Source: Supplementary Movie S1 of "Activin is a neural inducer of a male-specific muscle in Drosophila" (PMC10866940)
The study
The authors ask how a motoneuron and its target muscle influence each other during development in Drosophila melanogaster. They study the muscle of Lawrence (MOL), a male-specific dorsal longitudinal muscle of abdominal segment 5 (A5), alongside the conventional muscles of that segment.

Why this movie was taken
It is part of the basic description of normal muscle development, with no neural manipulation. A living male pupa (1151-GAL4/Y; UAS-mCD8::GFP), with its puparium removed, was filmed by confocal microscopy at 10-min intervals. The 1151-GAL4 driver puts membrane-targeted GFP in myoblasts and the muscles they form. There is one panel, shown in greyscale, with GFP white; neurons are not labelled. The printed label reads 24-44 hr APF (hours after puparium formation); there is no running clock. A label and arrow mark the MOL in late frames. In the matching figure the midline is at the top and the lateral edge at the bottom; the movie probably has the same orientation. No scale bar is visible in the frames seen.

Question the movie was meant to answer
How do the GFP-labelled cells and muscles in A5 change in position, shape and size over this period, and does the MOL differ from its neighbours?

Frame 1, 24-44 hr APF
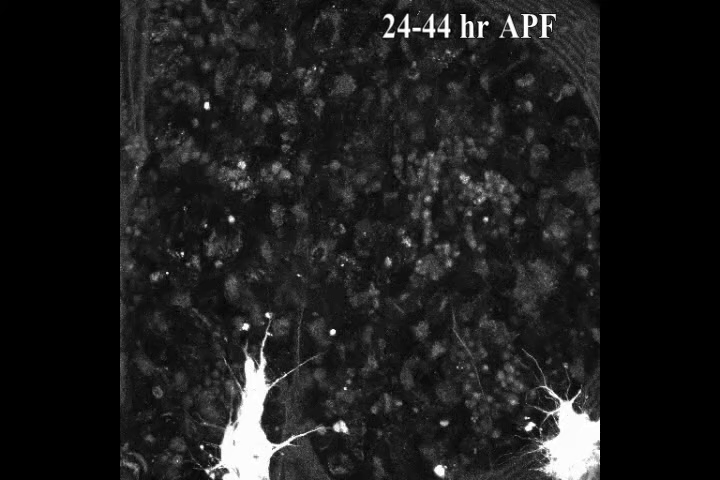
The system is the adult musculature of the dorsal abdomen being built anew during metamorphosis. In earlier studies, most larval abdominal muscles broke down while myoblasts set aside in the larva, associated with peripheral nerves, proliferated and spread dorsally. Founder cells then seed individual fibres, fusion-competent myoblasts add nuclei, and the myotubes attach to epidermal tendon cells. In male A5, one such fibre becomes the MOL, which is unusually large and whose male-specific development depends on its motoneuron. With GFP on myoblast and muscle membranes, the movie can show how A5 fibres emerge, and whether the MOL departs from its neighbours in placement or growth. It cannot show the nerve.

At the start, the myoblasts are still massed laterally and no adult fibre is recognisable. Two dense GFP-rich groups sit at the presumed lateral edge, probably in successive segments, too bright to resolve single cells. The better-seen group tapers toward the midline, and both extend long, thin, partly branched processes into unoccupied territory, as expected of cells exploring a migration route, though one frame cannot show movement. The small bright bodies near the processes could be detached cells or debris. The dim, rounded material dorsally is probably fat body, haemocytes or larval tissue remnants.

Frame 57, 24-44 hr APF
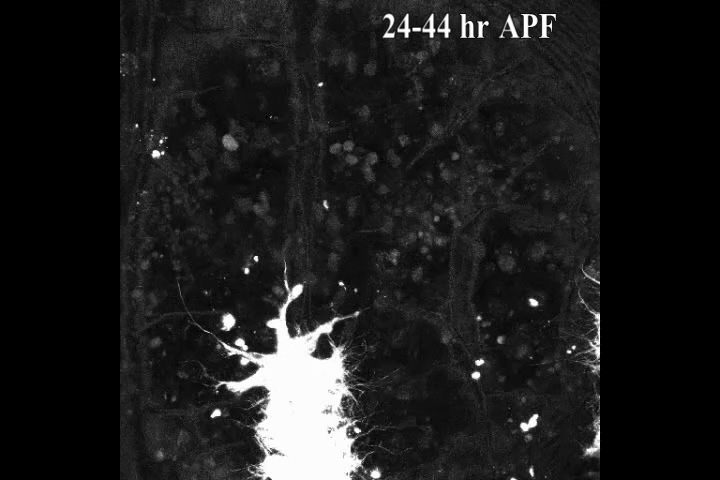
The myoblast group is now spreading dorsally and building a broad column, probably the sheet from which A5's parallel fibres will form. Its narrow stalk changes little at first. Later the gaps between side branches fill in, and the body more than doubles in width while its tip edges toward the midline. Proliferation in place, arrival of cells from the lateral pool, or both could supply the mass; the saturated signal hides individual cells and any fusion.

The long leading processes are exploratory, as suspected earlier: they extend, swing toward a neighbouring segment, thicken or withdraw, and the tip now points dorsally again. The flanks instead grow a dense fringe of short, fine protrusions directed across the segment. These may be nascent myotube ends seeking tendon cells along the future fibre axis, but no separate fibre, and so no MOL, can be identified. The neighbouring group has largely left the field, so some displacement may be tissue movement or drift.

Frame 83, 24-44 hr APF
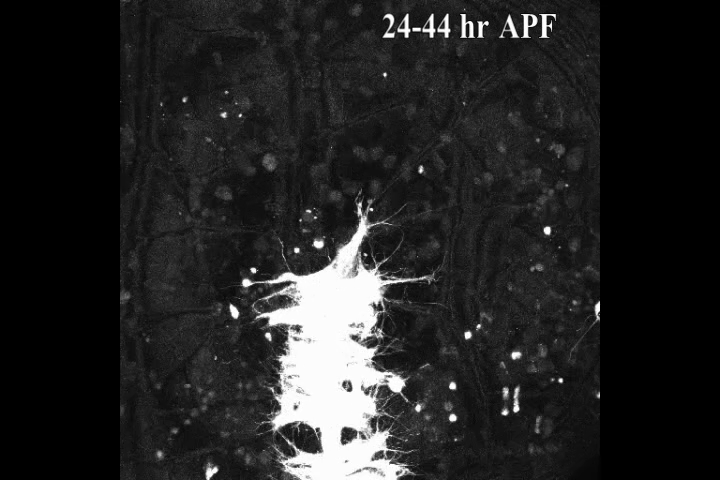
The myoblast column is starting to resolve into separate A5 fibres while its dorsal end is still advancing. Narrow clefts enter from both flanks and deepen, and near the lateral end they open into gaps on either side of a central bridge. The intervening bars run across the column and end in fine protrusions, as expected of myotubes elongating toward tendon cells. Clefts are widest laterally and scarce near the tip, suggesting that the older, lateral part differentiates first. Probably myoblasts are being taken up by fusion into neighbouring myotubes, although sorting or retraction could also open gaps. The bridge may be unfused myoblasts, perhaps lying along the unlabelled nerve.

At the front, competing processes give way to one broad extension pointing toward the midline. The tip advances further than the lateral gaps shift, so drift alone cannot explain it. Long side processes still extend and withdraw below it. All the bars look broadly alike, and no MOL can be identified yet.

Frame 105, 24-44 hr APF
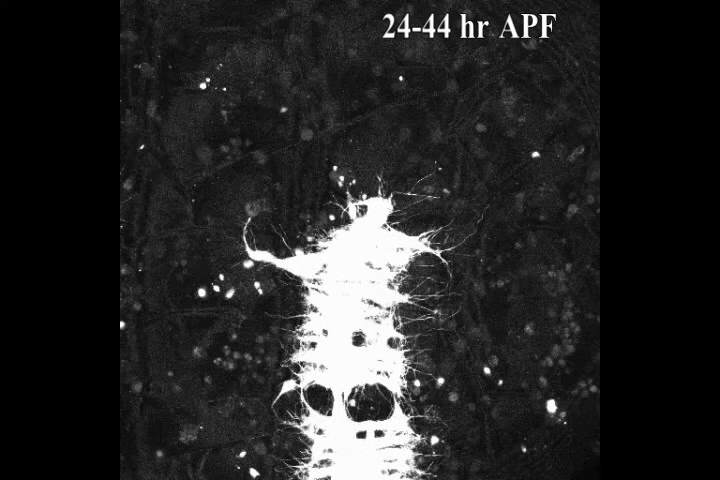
The A5 column is separating further into parallel fibres, and the split is reaching more dorsal levels. At the most lateral clear gap, the strands linking neighbouring myotubes thin and disappear, so small holes merge into one large opening, while the central bridge narrows to roughly half its width. This fits myoblasts between fibres being used up by fusion, although retraction or sorting would look similar. A second row of holes is opening closer to the midline, and fine, regular clefts now notch both flanks up to just below the cap. This strengthens the lateral-to-dorsal sequence of differentiation.

The front is consolidating rather than extending. The column's shoulders and the lateral gaps shift dorsally by similar amounts, so the column, or the tissue carrying it, is moving together. Meanwhile, the slender leading extension shortens and becomes blunt. Two flank processes give way to one stout process that bends dorsally, probably still exploring. No bar stands out as the MOL.

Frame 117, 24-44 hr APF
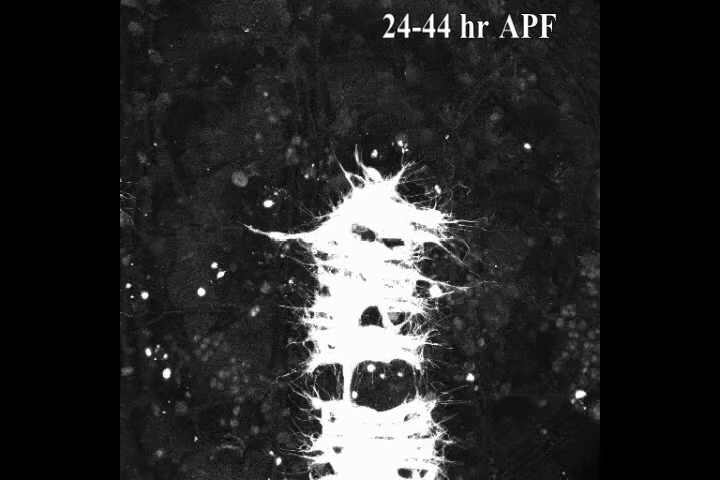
The A5 column is still separating into fibres, and separation has now reached the dorsal cap. Holes open just beneath the advancing front, in tissue that was continuous before, and the second-row hole enlarges and gains a neighbour, extending the lateral-to-dorsal sequence. At the large lateral gap, the cellular walls on both flanks dwindle to fine threads and the bridge narrows again, leaving a slender strand. Myoblasts between fibres are probably joining the myotubes by fusion, though retraction could also clear them; the persistent strand may follow the unlabelled nerve. The small bright bodies in the gap could be leftover myoblasts or debris.

The bars bordering this gap lengthen slightly across the segment, their ends still fringed with protrusions, as expected of myotubes seeking tendon cells. The front resumes its dorsal advance, slightly outpacing the gaps below: it forks, then the notch fills in. The hooked flank process loses its dorsal bend and straightens, so it did not establish a new route. No bar is identifiable as the MOL.

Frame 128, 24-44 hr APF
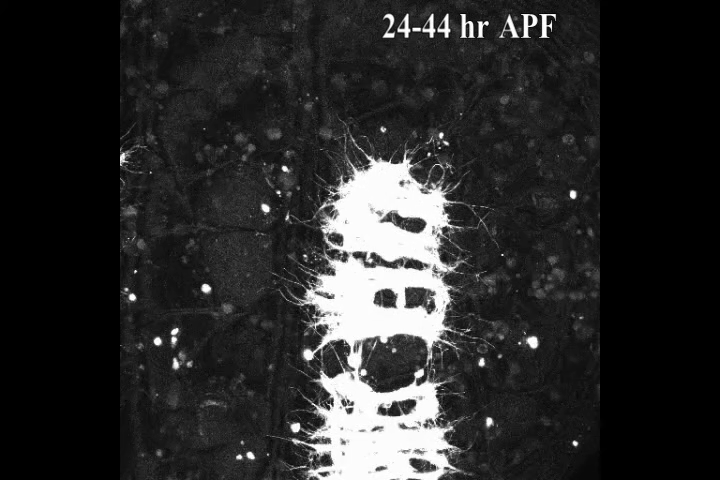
The A5 column is changing from a perforated sheet into a ladder of discrete fibres, and the dorsal half is catching up with the lateral half. Beneath the cap, a row of small pits enlarges and merges into a cleft crossing most of the column's width, as the cellular links within it thin and disappear. The second-row holes become squarer and wider, divided by a thin strand. Probably fusion is drawing the intervening myoblasts into the bars, with retraction still a possible alternative. A further gap opens within the more lateral bars, so lateral separation was not finished.

At the large gap, the bridge breaks from a smooth cord into fine threads and a swelling, suggesting that its remaining cells are dispersing or retracting; any nerve beneath would be invisible.

The front becomes blunt and its long flank process withdraws. The tip and gaps shift dorsally together, so this is mostly shared movement. Bar ends keep their fine fringe, consistent with a continuing search for tendon cells. No MOL stands out.

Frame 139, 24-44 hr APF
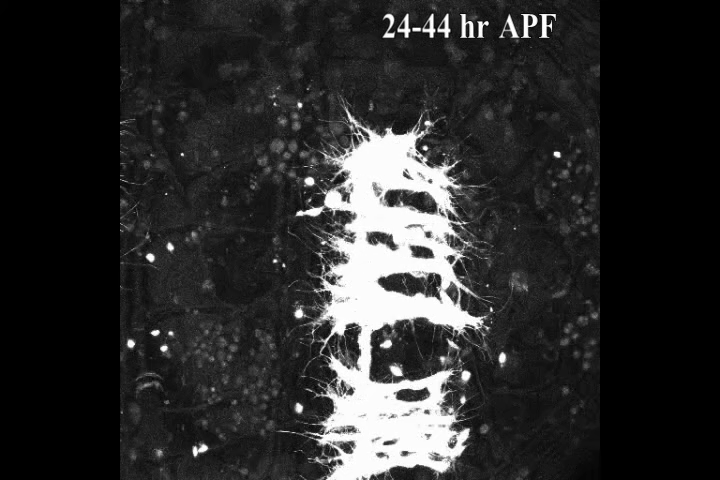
The myotubes are now lengthening across the segment while the ladder keeps separating. The fibre on the dorsal side of the large gap pushes its end out beyond its neighbours on one flank: long branched processes appear first, then a stout taper fills in behind them, as expected of a myotube growing toward a tendon cell. It is the first bar to look different, but nothing yet shows that it is the MOL.

Clearing of the gaps is not one-way. The divider in the second-row holes thins to threads and disappears, leaving one wide opening, yet the cleft nearer the cap widens and then partly refills, so cells are probably still moving in or rearranging between fibres. The bridge also re-forms as a solid cord, weakening my suggestion that it was dispersing. It lines up with a continuous spine reaching the cap, perhaps unfused myoblasts following the unlabelled nerve.

The tip advances more than the lateral gaps, so the column is stretching dorsally. A rounded, tailed cell now lies against its flank, possibly a myoblast or haemocyte.

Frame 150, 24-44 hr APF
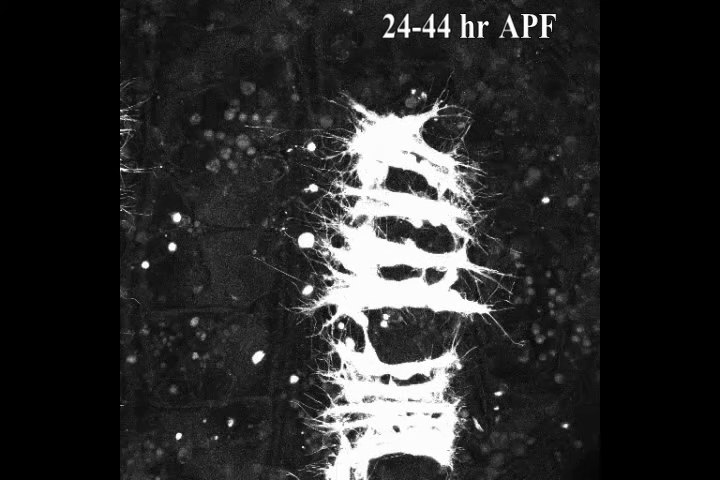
The fibres near the cap are now separating fastest, while the fibre bordering the large gap keeps its lead in length. Two small holes between the dorsal bars merge into one broad opening as the cellular partition between them breaks down, and the cleft under the cap widens. The lateral bars also sharpen into thin, parallel fibres. Fusion of the intervening myoblasts would explain this, but the opening just dorsal to the longest fibre narrows and gains a new cross-strand, so cells or processes still rearrange between fibres.

The longest fibre sends a very long process beyond its tip, and its dorsal neighbour now extends a spray of long processes on the same flank. Precocious outgrowth is therefore not unique to one fibre and does not yet mark the MOL. The bridge thins and slants but persists.

The cap spreads into two process-bearing corners; tip and gaps move dorsally by similar amounts. The rounded cell separates from the flank and stays apart, so it is not joining the column here. It could still be either an unattached myoblast or a haemocyte that has taken up labelled material, because it is as bright as the muscle; its "tail" proves to be a separate body.

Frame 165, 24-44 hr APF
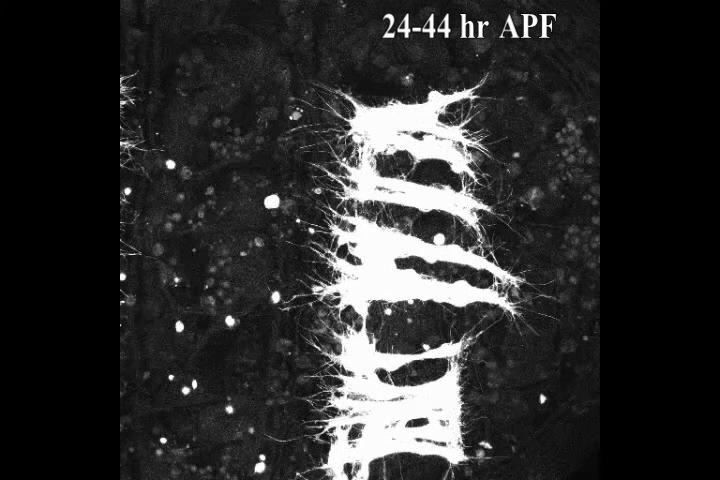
Two adjacent fibres now outgrow the rest. The dorsal neighbour of the longest myotube converts its spray of processes into a solid taper and catches up, so their tips converge well beyond the other fibre ends on that flank. The most lateral fibres barely lengthen, so this is probably selective growth toward tendon cells. Either fibre could be the MOL, but neither is clearly larger than the other.

The cellular links between these two fibres reorganise into one strut, which then breaks, leaving a long opening. Just dorsal to the pair, the spine thins to fine threads, while the cap becomes bar-like as a cleft forms beneath it. Fusion or retraction could explain this clearing. The spine is therefore not a lasting cable, although an unlabelled nerve could remain.

Lateral to the large gap, the bordering fibre separates from its neighbour as small holes merge, and sends a fine process toward the longest fibre. The rounded cell moves farther away, so it is mobile and unattached, but its movement does not tell a haemocyte from a loose myoblast.

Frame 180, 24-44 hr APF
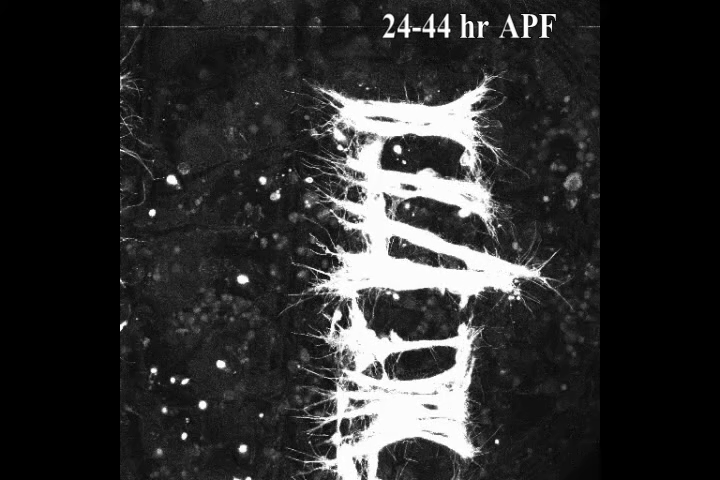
The two long fibres now converge on one end point, closing the space between them into a wedge. The dorsal one extends furthest and overtakes its partner, whose end barely lengthens, and a shared spray of fine processes extends beyond them. They may be seeking the same tendon-cell territory or joining, but the saturated signal cannot separate contact from membrane fusion. This makes the pair the best MOL candidate so far, though not a proven one.

Near the cap, the partition between two holes breaks, leaving one wide opening, as expected if intervening myoblasts are absorbed or retract. The cap hardly advances dorsally but widens across the segment by its two corners, so growth there has probably turned from migration to fibre elongation.

The spine re-forms as a solid column dorsal to the pair, so its earlier thinning was temporary; myoblasts may still move along it. Laterally, the bordering fibre becomes thin and straight, its oblique process is lost, and short links join the large gap's edges. Rounded bodies appear within the gaps; they could be haemocytes or loose myoblasts.

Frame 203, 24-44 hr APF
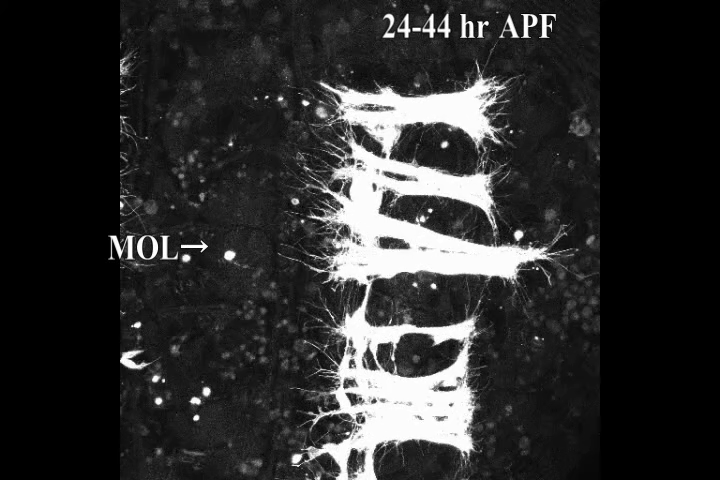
The MOL is taking shape as the two converging fibres close together, and the added label points at this pair, supporting the earlier candidate. Their wedge does not close smoothly: cellular material nearly fills it, it reopens, and then it closes again from the shared tip, leaving a short slit beside the spine. The result is a thick bar whose tip, fringed with long processes, reaches well beyond the neighbouring fibre ends on that flank. Earlier studies found that the MOL has more nuclei than its neighbours, so it may be gaining mass by incorporating nearby myoblasts or even the partner myotube. The membrane signal cannot distinguish fusion from tight apposition.

The dorsal fibres stay shorter. The spine breaks between the cap and the next fibre and then partly regrows as a thin tassel, but stays thick beside the MOL, perhaps as a local myoblast supply. Lateral to the MOL, links across the large gap dwindle to one slender strand plus a few threads, isolating the MOL further.

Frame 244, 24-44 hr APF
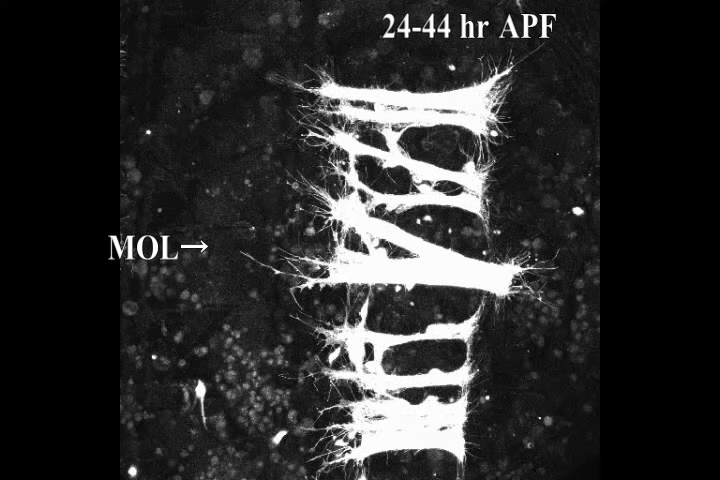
The MOL is consolidating into one trunk while the myoblast material around it is depleted. The slit between its two components fills from the shared tip inward, leaving a Y with two arms on the opposite flank. Fusion or tight apposition still cannot be separated. Its leading end becomes blunter and gives up the narrow point it had, yet a fan of long processes keeps spreading from it and shortens only briefly at the end. Both ends are therefore probably still exploring, and the blunt shape need not mean tendon contact.

The next dorsal bar proves to be two fibres: its slit widens, small rounded or spindle-shaped cells, probably myoblasts, appear inside, and only a few struts remain. The cap similarly begins to divide and extends further across the segment on the flank away from the MOL's leading tip.

The spine, thick beside the MOL last time, thins to strands, fitting a myoblast supply being used up, though cells could also disperse. Lateral to the MOL, its link breaks, re-forms and thins again. Among the most lateral fibres, small gaps open and then largely refill, so separation there remains reversible.

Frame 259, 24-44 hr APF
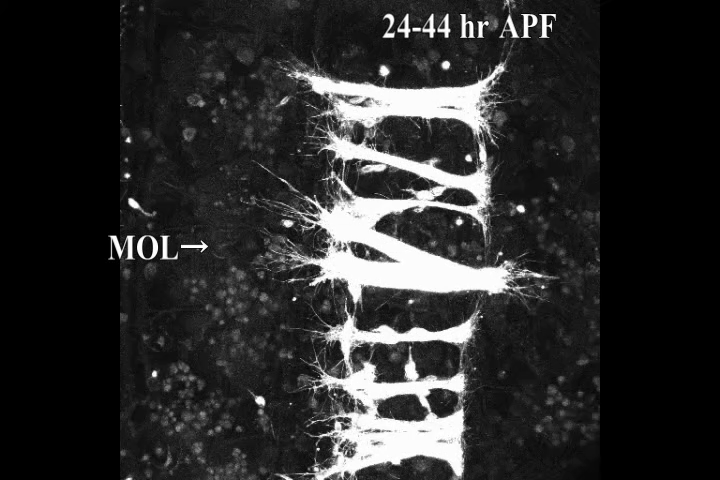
Cells are passing through the gap beside the MOL while its outgrowth pauses. Lateral to the MOL, the gap first holds only fine threads. A spindle-shaped cell then stands on the next lateral fibre, a long spindle spans the gap, and finally a taper hangs from the MOL's edge while another spindle lies on the lateral fibre. These bodies are probably myoblasts moving along a fixed track, perhaps the unlabelled nerve. Recruitment into the MOL would fit, but cells change shape and place too much between images to follow one with certainty, and entry is not seen. The slit between the two arms narrows further, and the neighbouring dorsal fibre now merges at one end with the dorsal arm, by fusion or close contact.

The conventional fibres stay thin. Struts between the cap and its neighbour disappear, and the cap's own slit partly refills. Rounded cells sit on the lateral fibres, and one sends a process across the gap, as expected of myoblasts exploring between fibres. Gaps also widen among the most lateral fibres.

The MOL's leading tip does not advance, yet it still bears long processes, so it has probably not settled on a tendon cell.

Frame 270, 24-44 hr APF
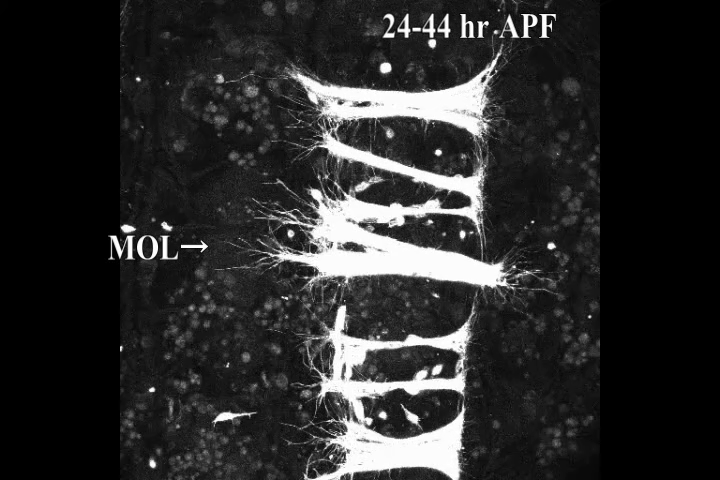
The MOL is still closing into one trunk, and its growth now favours the end opposite the earlier leading tip. The slit between its arms shortens and narrows from the junction outward, and the lateral arm draws out into a long taper with branching processes. The earlier leading tip gives up a little ground but keeps its fringe, so both ends are probably still seeking tendon cells.

Traffic beside the MOL runs both ways. A spindle-shaped body and fine threads bridge the gap lateral to it and become a cord, which then parts at the MOL and leaves a rod on the next lateral fibre. Recruitment there is therefore uncertain. The dorsal neighbour also begins to separate from the MOL's dorsal arm, favouring close contact over fusion, while rounded cells, probably myoblasts, line its length.

Between the lateral fibres, a stalked cell flattens along one fibre and two oval cells later sit there, while a strut gives way to a free spindle-shaped cell. The most lateral fibres compact into one thick bar, so their separation partly reverses again.

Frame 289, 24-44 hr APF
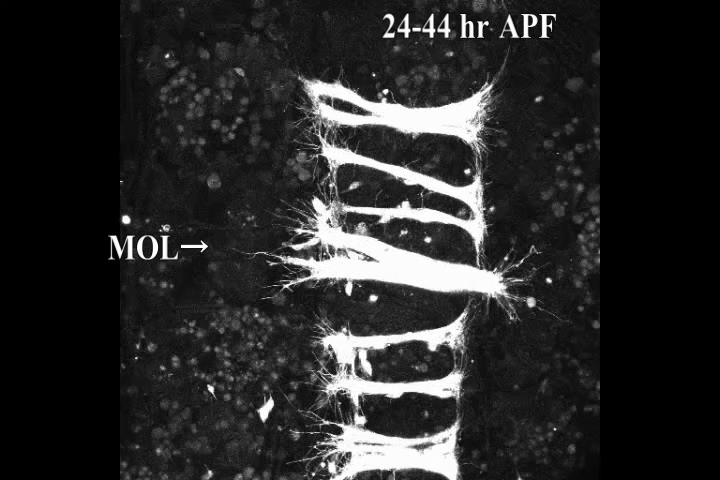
The MOL has stopped closing for now, and its fibres are shedding or absorbing the cellular material around them. The dense mass at the fringed end of its dorsal arm clears, leaving two distinct arms whose junction barely moves, so complete merging into one trunk, which I had expected, is not yet happening. The long processes there become fewer and shorter, while the opposite tip holds position with its fringe splayed, suggesting local probing more than outgrowth.

The dorsal neighbour is now clearly a separate fibre, tied to the MOL only by fine threads, which confirms contact over fusion. Fewer rounded cells line it. The rod on the next lateral fibre collapses into that fibre's end, and most oval cells between the lateral fibres disappear. These are probably myoblasts being incorporated, though some may have migrated away.

The cap's slit runs nearly its whole length, then closes from one end into a Y. Slits also reopen in the most lateral bar, so pairing of conventional fibres remains reversible.

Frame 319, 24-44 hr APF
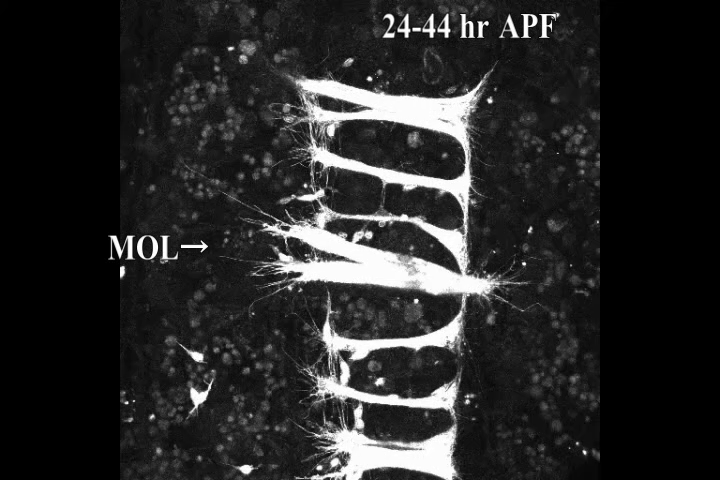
The MOL is elongating again, now at its forked end. Both arms taper and reach farther past the conventional fibres, most strongly the dorsal arm, whose tip carries very long processes. The opposite tip advances briefly, then gives the gain back and ends with a sparser fringe. All along that border the other fibre ends also become smoother, joined by a thin, continuous band, probably because tendon contact is starting there first. A dimmer patch in the MOL trunk could be local thinning or an overlying cell blocking light.

Cells outside the column make contact with it. A branched cell already lying well outside moves toward the next lateral fibre, and the clump of cells at that fibre's end strings out into a short chain that meets it. About half an hour later the chain has parted: two joined branched cells lie outside, while spindle-shaped cells still come and go at the fibre end. One cell has probably left the column, although the movement could be an exchange. If these are myoblasts, dispersal as well as fusion can clear the gaps. Spindle-shaped cells among the arms' processes become scarcer, and may have fused with the MOL or moved away.

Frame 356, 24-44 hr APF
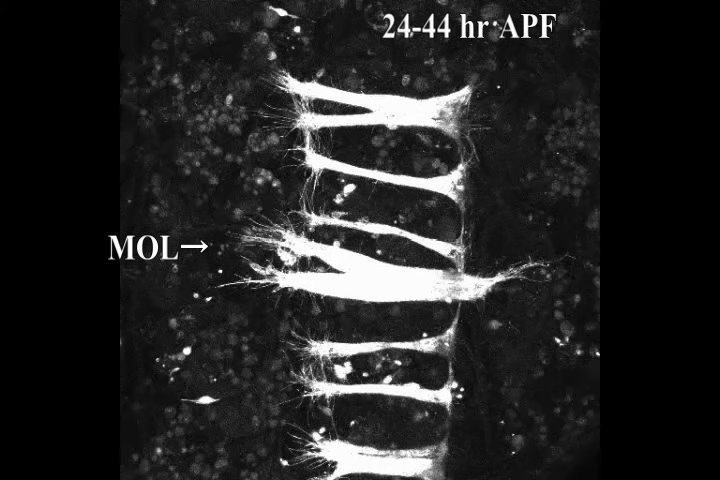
The MOL is resuming outgrowth at its unforked end while its arms draw together. That tip changes from a blunt, splayed fringe into a narrow, branched extension reaching well past the conventional fibre ends. At the fork the lateral arm sends out very long processes and then shortens them, its body keeping much the same lead over the neighbouring fibres, while the dorsal arm's body shortens as loose cells appear beyond its end. The junction shifts modestly toward the arm tips. This fits continued merging, though fusion and tight apposition still cannot be separated.

Along the unforked border, the band joining the other fibre ends thins into threads, so my suggestion of early tendon contact there is weakened. Dimming now affects several fibre ends on this side, favouring overlying tissue over local thinning of the MOL.

Bridges between the conventional fibres also break down. A strut near the dorsal fibres snaps, and the stalked cords between lateral fibres break up into rounded bodies. Spindle-shaped cells beside the fibre ends move into a dorsal gap and remain unattached, while others cluster between the MOL's arm tips. They are probably myoblasts, but incorporation is not shown.

